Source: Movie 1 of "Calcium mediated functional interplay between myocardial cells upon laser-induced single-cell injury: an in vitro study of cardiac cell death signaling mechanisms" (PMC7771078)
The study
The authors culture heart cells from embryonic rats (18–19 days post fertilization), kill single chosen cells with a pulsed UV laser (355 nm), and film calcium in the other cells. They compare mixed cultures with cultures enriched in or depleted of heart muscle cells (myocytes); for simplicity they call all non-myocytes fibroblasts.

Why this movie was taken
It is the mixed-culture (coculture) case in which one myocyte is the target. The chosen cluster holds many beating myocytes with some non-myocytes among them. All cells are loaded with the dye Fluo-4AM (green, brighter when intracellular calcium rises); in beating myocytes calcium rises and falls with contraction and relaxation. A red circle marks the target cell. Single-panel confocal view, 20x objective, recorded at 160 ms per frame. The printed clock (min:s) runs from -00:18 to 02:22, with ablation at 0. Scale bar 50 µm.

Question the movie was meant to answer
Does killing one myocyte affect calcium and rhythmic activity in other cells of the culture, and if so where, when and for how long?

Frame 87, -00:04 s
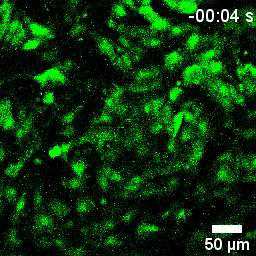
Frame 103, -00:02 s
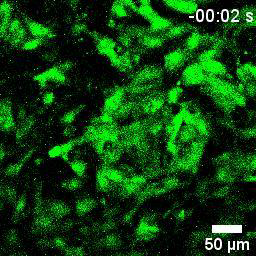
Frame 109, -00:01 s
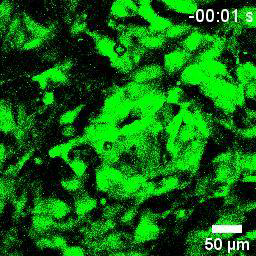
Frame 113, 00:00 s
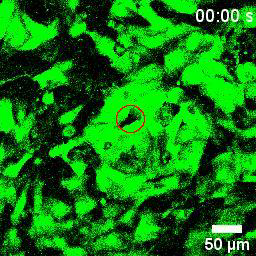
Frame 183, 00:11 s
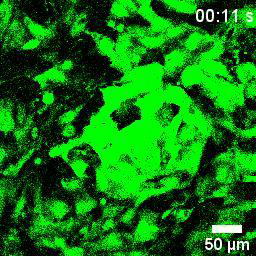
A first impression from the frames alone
A skipped band loads late, closing in slowly from both sides. The kymograph shows a dark wedge after injury: cells near the wound and the lower rim farther out are bright first, and the band between fills over roughly the next 8-10 s, with both edges moving inward. By eye the edges move only a few µm per second, far slower than the beat. Farther cells load before nearer ones, so distance from the wound cannot set loading time. Inference: fast electrical loading of excitable cells may be followed by slow chemical filling (calcium or IP3 through junctions, or ATP) of a poorly responding, perhaps non-myocyte, patch. The band's later recovery follows the rim's, so loading order does not predict recovery order.

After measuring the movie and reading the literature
Killed heart cell: two-step calcium rise, no skip
After one heart cell is killed, the whole beating field brightens within about two seconds and cells up to roughly 95 µm away then rise a second time over several seconds; the band that looked skipped had joined the first rise and looked dark mainly because it is dimmer in every beat.

The first reader saw a band below the wound that seemed skipped, then filled slowly from both sides. What cannot be settled comes first: this is one wound in one movie, no other movie has a comparable cluster, and no voltage signal, staining or blocker tells what carries the signal.

The dark wedge is in the pixels. But the band is not skipped. All 24 of its 24 blocks beat before injury, and all join the first rise, with a median plateau of 1.2 times their own beat peak. Some strips reach only about 1.0 while surroundings reach 1.2-1.4, so a modest lag remains in places. Much of the contrast is fixed: time to a given grey level follows how bright a pixel is in normal beats (rho -0.89), and bright cells saturate early.

The first rise is field-wide. From 20 to 200 µm, 9 of 9 rings are about half-way at the same frame. A second rise then occurs only nearer the wound: 22 of 30 unsaturated blocks at 50-95 µm, 2 of 14 at 95-120 µm, 0 of 35 beyond. Within 50 µm saturation leaves almost nothing to test. Blocks with the second rise recover later (median frame 747 against 325), also at 75-95 µm (695, n=11, against 359, n=3); at 50-75 µm the single non-riser goes the other way.

Whether the second rise travels is less clear. For an outward front: a plane fit at about 14 µm/s, far above chance (R2 0.58), and later times farther from the wound (rho 0.47, 42 blocks). Against: 24 unsaturated blocks show no order with distance (rho 0.06); the lower half shows a weak inward trend (p=0.04), as the first reader saw; and the fitted speed exceeds the paper's 4-7 µm/s. Closing from both sides is therefore unlikely, not excluded. The rim lacks a second rise that could start an inward front. Cell-by-cell delays would also fit.

A non-myocyte band is unlikely, since it beats and stays high while the paper's non-myocytes give one brief transient. Sideways movement was absent but the test was insensitive, and focus could not be tested.

The source paper's Fig. 3b already plots the fast step in all rings and the slower climb in outer rings; its text reports slow spread and outside-in recovery. It does not name two steps or mention the band. Bounded, slower wound waves are known in fly epidermis. What is left is a refinement of a plotted result.

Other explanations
1) Slow closing from both sides, as first reported: for, fixed-level kymograph and lower-half trend p=0.04; against, rim blocks lack a second rise from which an inward front could start, the overall closing index is not significant (p=0.11), ordering has no positive relation to distance from the rim (rho -0.08 to -0.12). About 0.15.
2) Poorly responding non-myocyte patch: against, 24 of 24 blocks beat, sustained level, while the paper's non-myocytes give one brief transient. No staining of this field. About 0.05.
3) Display artefact only, one shared time course: against, unsaturated blocks differ (22 of 30 near, 0 of 35 far). About 0.05.
4) Contraction or focus: no sideways shift, but z untested and the control was insensitive. About 0.1 as the main cause of the second rise.
5) Each cell rises at its own pace, no travelling front: for, no distance order in 24 unsaturated blocks. Not excluded; compatible with the best explanation except its direction.
6) Extracellular ATP rather than junctions: not separable.

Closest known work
PMC7771078 (source, opened): nearest. Same movie; slow spread, two-step ring curves, distance-dependent amplitude and outside-in recovery. Left over: the explicit fast/slow split, its limit near 95 µm, and that the dark band is not skipped.
PMC3629559 (opened in passages): laser-wounded fly embryo epidermis, outward bounded calcium wave, 6.9 µm/s to 39 µm, gap-junction dependent; non-excitable tissue, no field-wide step described in the passages read.
PMC6062622 (opened in passages): synchronised calcium release in trabeculae; no single-cell killing.
PMC5640625 (abstract only): astrocyte waves by gap junction near and ATP far. PMC4980486 (abstract only): slow IP3-receptor waves in fly discs.

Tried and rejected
Fixed grey-level fronts: reproduce the wedge but follow brightness. One shared time course: rejected. Front from the rim: not supported by distance, not fully excluded because of the lower-half trend. Clean circular front about the wound: rejected; best origin lies up-left, near (98,90), and unsaturated blocks show no distance order. Sideways movement: none found, control insensitive. Non-myocyte patch: 24 of 24 blocks beat. Seven literature searches in all, none gave a cardiac report of such a band. Not possible here: focus, voltage, staining, blockers, unsaturated raw data.

